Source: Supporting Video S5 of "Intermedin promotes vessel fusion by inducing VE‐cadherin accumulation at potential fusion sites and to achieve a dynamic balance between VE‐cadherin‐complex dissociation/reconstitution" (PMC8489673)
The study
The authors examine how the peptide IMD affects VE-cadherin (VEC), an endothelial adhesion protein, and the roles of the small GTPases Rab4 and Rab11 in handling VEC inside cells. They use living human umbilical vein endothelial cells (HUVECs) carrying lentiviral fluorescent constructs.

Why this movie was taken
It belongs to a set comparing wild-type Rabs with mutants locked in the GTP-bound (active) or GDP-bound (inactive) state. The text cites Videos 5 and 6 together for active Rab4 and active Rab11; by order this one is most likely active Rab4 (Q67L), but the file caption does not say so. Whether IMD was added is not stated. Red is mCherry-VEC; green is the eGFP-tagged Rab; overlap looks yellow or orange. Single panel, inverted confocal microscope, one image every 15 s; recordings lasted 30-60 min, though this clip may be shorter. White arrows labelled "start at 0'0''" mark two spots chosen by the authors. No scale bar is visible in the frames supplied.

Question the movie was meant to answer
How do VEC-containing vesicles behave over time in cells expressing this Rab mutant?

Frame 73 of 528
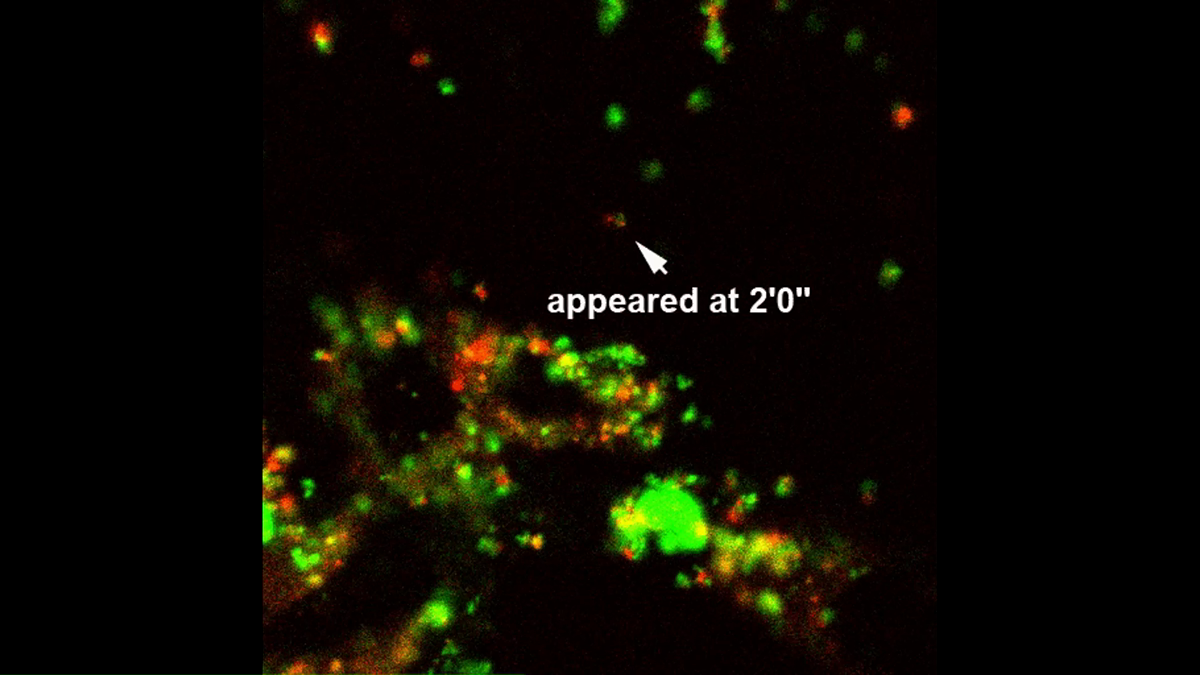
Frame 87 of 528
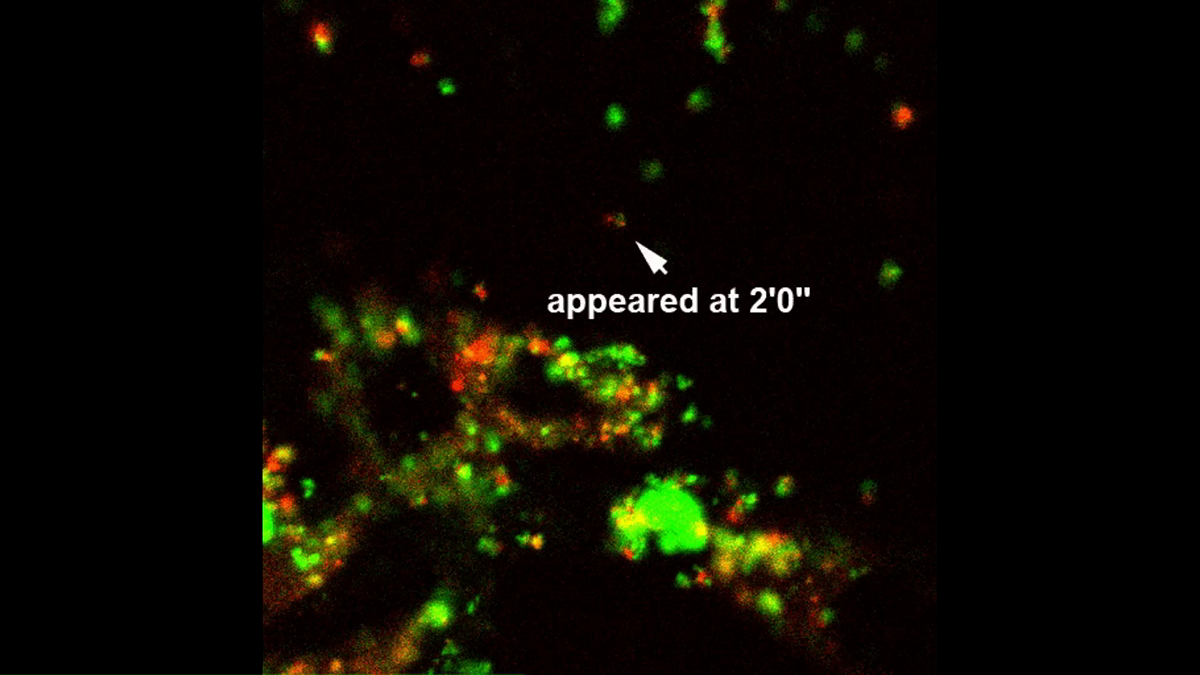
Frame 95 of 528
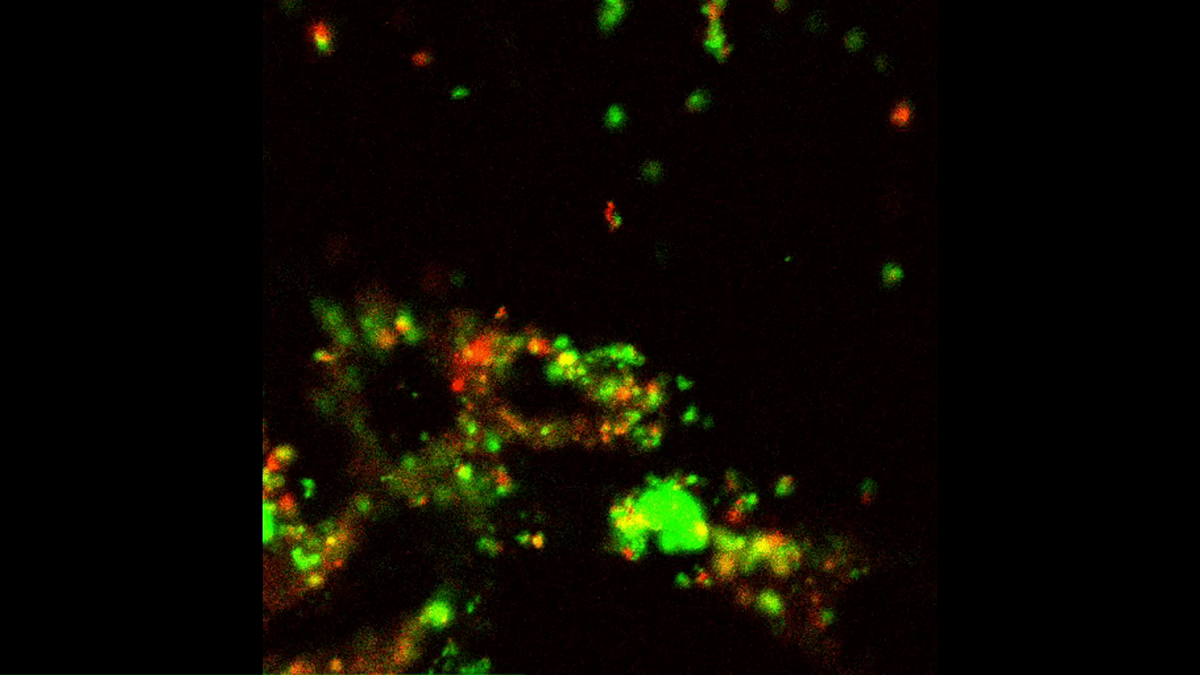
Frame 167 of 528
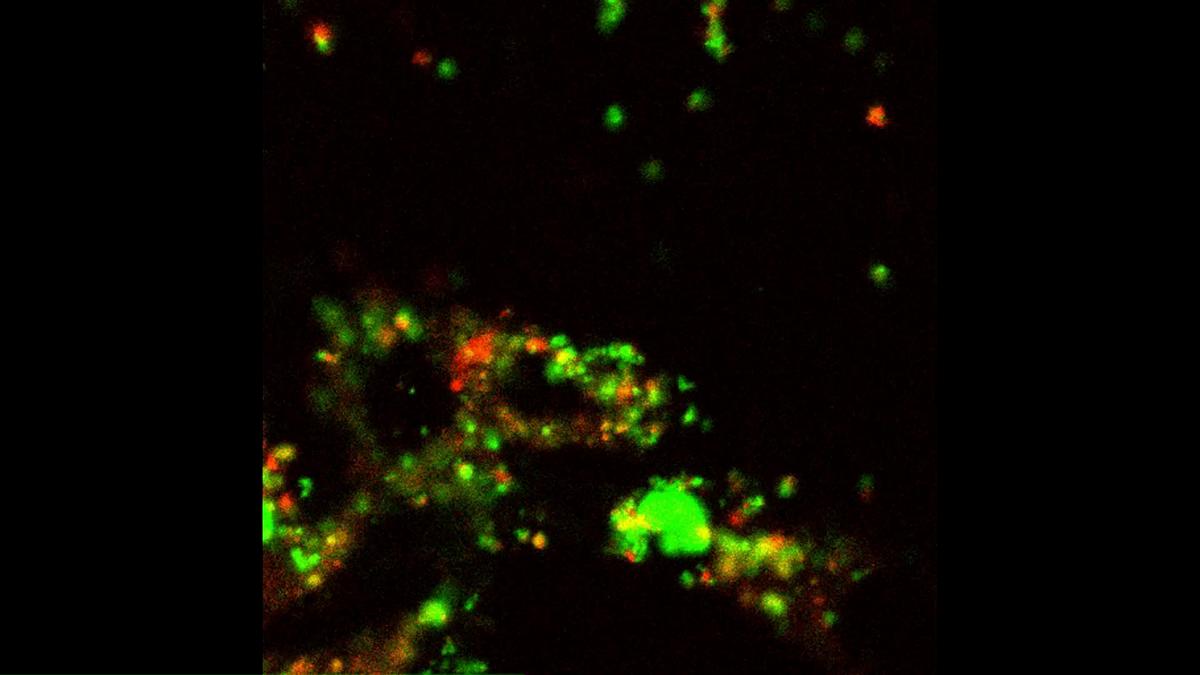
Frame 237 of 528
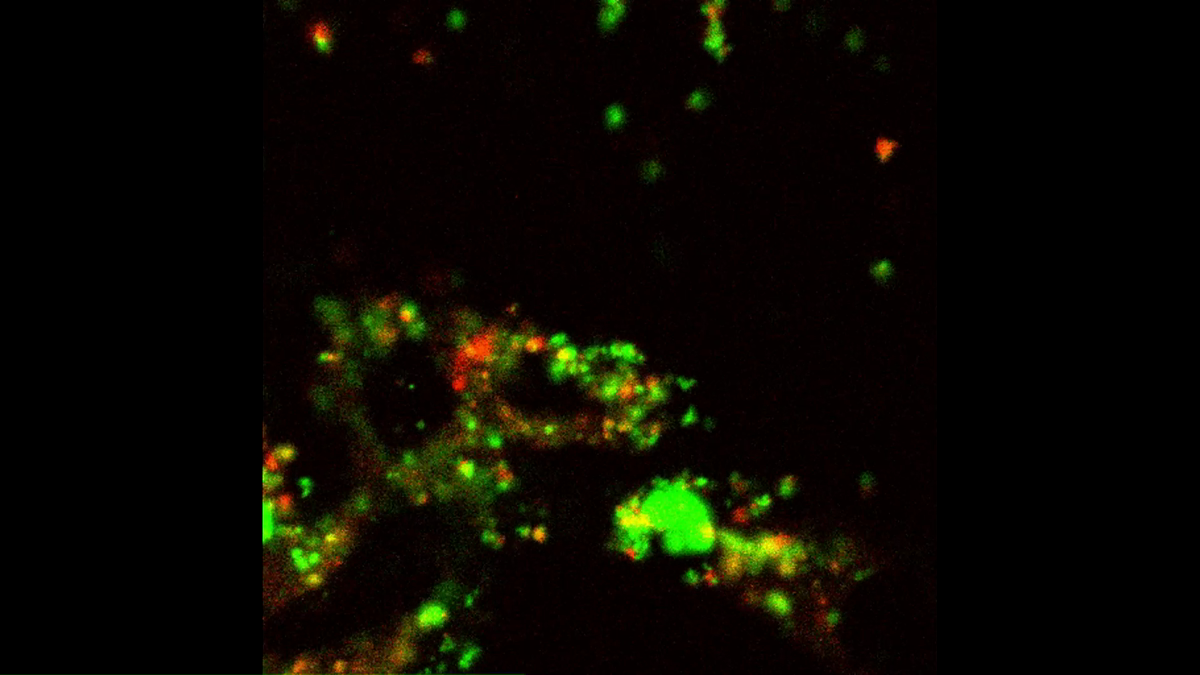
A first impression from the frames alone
Both carriers the authors timed as appearing hold VEC and the active Rab at opposite ends rather than mixed. Seen: whenever either carrier is in sharp focus it has a VEC-rich end and a separate Rab or mixed end (for example frames 73, 95, 358, 411, 443, 508, 523), and the pair's orientation changes between scans while the two parts stay together. Many clustered endosomes that barely move look more blended. Established: in other cells, endosomes carry distinct Rab domains and cargo-rich tubules, and Rabs can recruit motor adaptors. Inference: a mobile VEC carrier may be a cargo domain towed by, or linked to, a small Rab cap, so that Rab placed at one end, not total Rab, marks mobility. Sequential channel scanning can separate the markers on a moving object, but an offset from scan order should follow the direction of travel. The polarity has not been measured against travel.

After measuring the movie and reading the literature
Cargo and Rab4 sit apart on moving vesicles
Two or three moving vesicle-like bodies in this movie carry the adhesion protein VE-cadherin and the traffic protein Rab4 in neighbouring, partly overlapping patches, but some still bodies look the same and another moving one is mostly blended, so patchiness alone does not tell which bodies move.

VE-cadherin (VEC) taken into endothelial cells is thought to return to the surface on endosomes marked by Rab4 or Rab11. The first reader saw that two moving carriers in the active-Rab4 movie hold VEC and Rab4 at opposite ends, and proposed that a Rab cap marks or tows a mobile carrier.

First, what is missing. Whether the two colours were recorded at once is not stated in the passages read, no electron microscopy exists for these carriers, and the sensitivity of my lag test was not checked. One membrane cannot be told from two touching vesicles.

The two-part appearance is real in both labelled carriers and one unlabelled track. Red and green centres lie up to 4.9 and 6.3 pixels apart in the labelled two, roughly half a micrometre, with split-half error of at most 0.4 pixel. Still puncta show no S5 channel shift. 'Whenever in sharp focus' is too strong: of 30 bright scans, 20 are separated by two pixels or more and six are blended. One carrier is a red rod with a mixed half, not two pure ends.

Sequential scanning is not excluded. Offsets do not follow steps significantly, but there are few steps, and scan 28 hints at motion within a scan. It is unlikely to be the main cause, because a still spot keeps a 4.3-5.2 pixel split in all 16 sampled scans.

That spot also weakens the proposed meaning. The authors' right-hand carrier is the opposite case: it wanders for 22 measured scans with median separation 0.85 pixel. Across five movies, 14 mobile and 94 other tracks of comparable size have the same median separation, 2.2 pixels (p=0.92). Strongly split still objects occur in five of five movies, including 3 of 8 in GDP-locked Rab4. Two-part movers were confirmed in three of four other movies, one each.

Some results point the other way. The share of strongly split tracks is higher among movers in four of five movies, on one to five movers each, and the right-hand carrier's separation rises from 0.32 to 0.85 pixel when it moves. A weak link with mobility, or some motion-made separation, remains possible.

The Rab-rich side leans toward net travel in six tracks, but step-by-step alignment is inconsistent and angles are autocorrelated. I give a Rab-oriented carrier about 6%.

The paper counts double-positive carriers and plots number, distance and speed. Rab4 endosomes as mosaics of overlapping domains are already described, and polarised moving carriers are known in another pathway. What is left as new is an ordinary case: VEC beside Rab4 in a few HUVEC carriers.

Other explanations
(a) Sequential channel scanning as main cause: 10%. For: acquisition order not stated in the passages read; jagged outlines and scan 28; carrier C's separation grows on moving. Random jitter within a scan need not follow net travel, so the reader's direction test is incomplete. Against: lag slopes -0.02 to 0.07, all p>0.1, but n is 7-10 steps for A, B, D and D reaches R2 0.21; C with median step 6.4 px has d 0.5 px overall; still objects are split too.
(b) Channel misregistration: <2% in S5. In S3 the median still offset is (-0.25,-1.13) px from only 7 tracks, so S3 offsets are less certain.
(c) Two touching or tethered vesicles: about 35%, part of the 80% above. B's parts stay together through 11 measured scans, which argues against chance overlap, not against tethering.
(d) Rab cap tows or orients cargo: about 7%. For: green end leans to net travel, mean cosine A 0.53, D 0.45 (p=0.08), B 0.48; 0.28-0.42 in the S1, S3, S6 movers. Against: step alignment is inconsistent: next-step/previous-step cosine A -0.14/-0.28, B 0.12/0.24, D 0.45/0.12, S1 0.20/-0.19, S3 0.43/-0.01, S6 -0.23/0.15.

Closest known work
Nearest: PMC2808209 (GRASP-1, opened) describes endosomes as a mosaic of discrete but overlapping Rab4/Rab5/Rab11 domains, with live two-colour imaging of Rab11 structures segregating from larger domains. Same: separate domains on Rab4/Rab11 endosomes. Differs: neurons, other markers, no VEC. Left as new: only the VEC/Rab4 case in HUVECs.
PMC4021352 (opened): ER-to-Golgi carriers with cargo and COPI at opposite poles; orientation reduced by motor depletion. Differs: secretory route, no Rab4.
PMC8110786 (opened): VEC recycling through tubular PACSIN2/EHD4/MICAL-L1 compartments in HUVECs. Differs: at junctions; no Rab4 domain in passages read.
PMC6510885 (opened): HUVEC VEC recycling and Rab4+ vesicles in fixed cells; no geometry within a vesicle in passages read.
PMC10323252 (abstract only): Rab4/Rab11 proximity proteomes.

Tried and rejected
Row-by-row jitter correlation between channels was dropped: empty background already has red-green correlation 0.84-0.86 in the smoothed decoded video noise. The lag regression was negative but no simulated lag was injected, so its sensitivity is unknown. The automatic tracker missed most of A, so A, B and D were seeded by hand. Track S3b failed on re-tracking; S1a, S7a and S7b settled on or merged with still objects, so their net cosines (0.86, 0.70, 0.76) are not used although they favour the Rab-leading idea. Six literature searches showed no paper on VEC/Rab4 polarity in moving carriers.

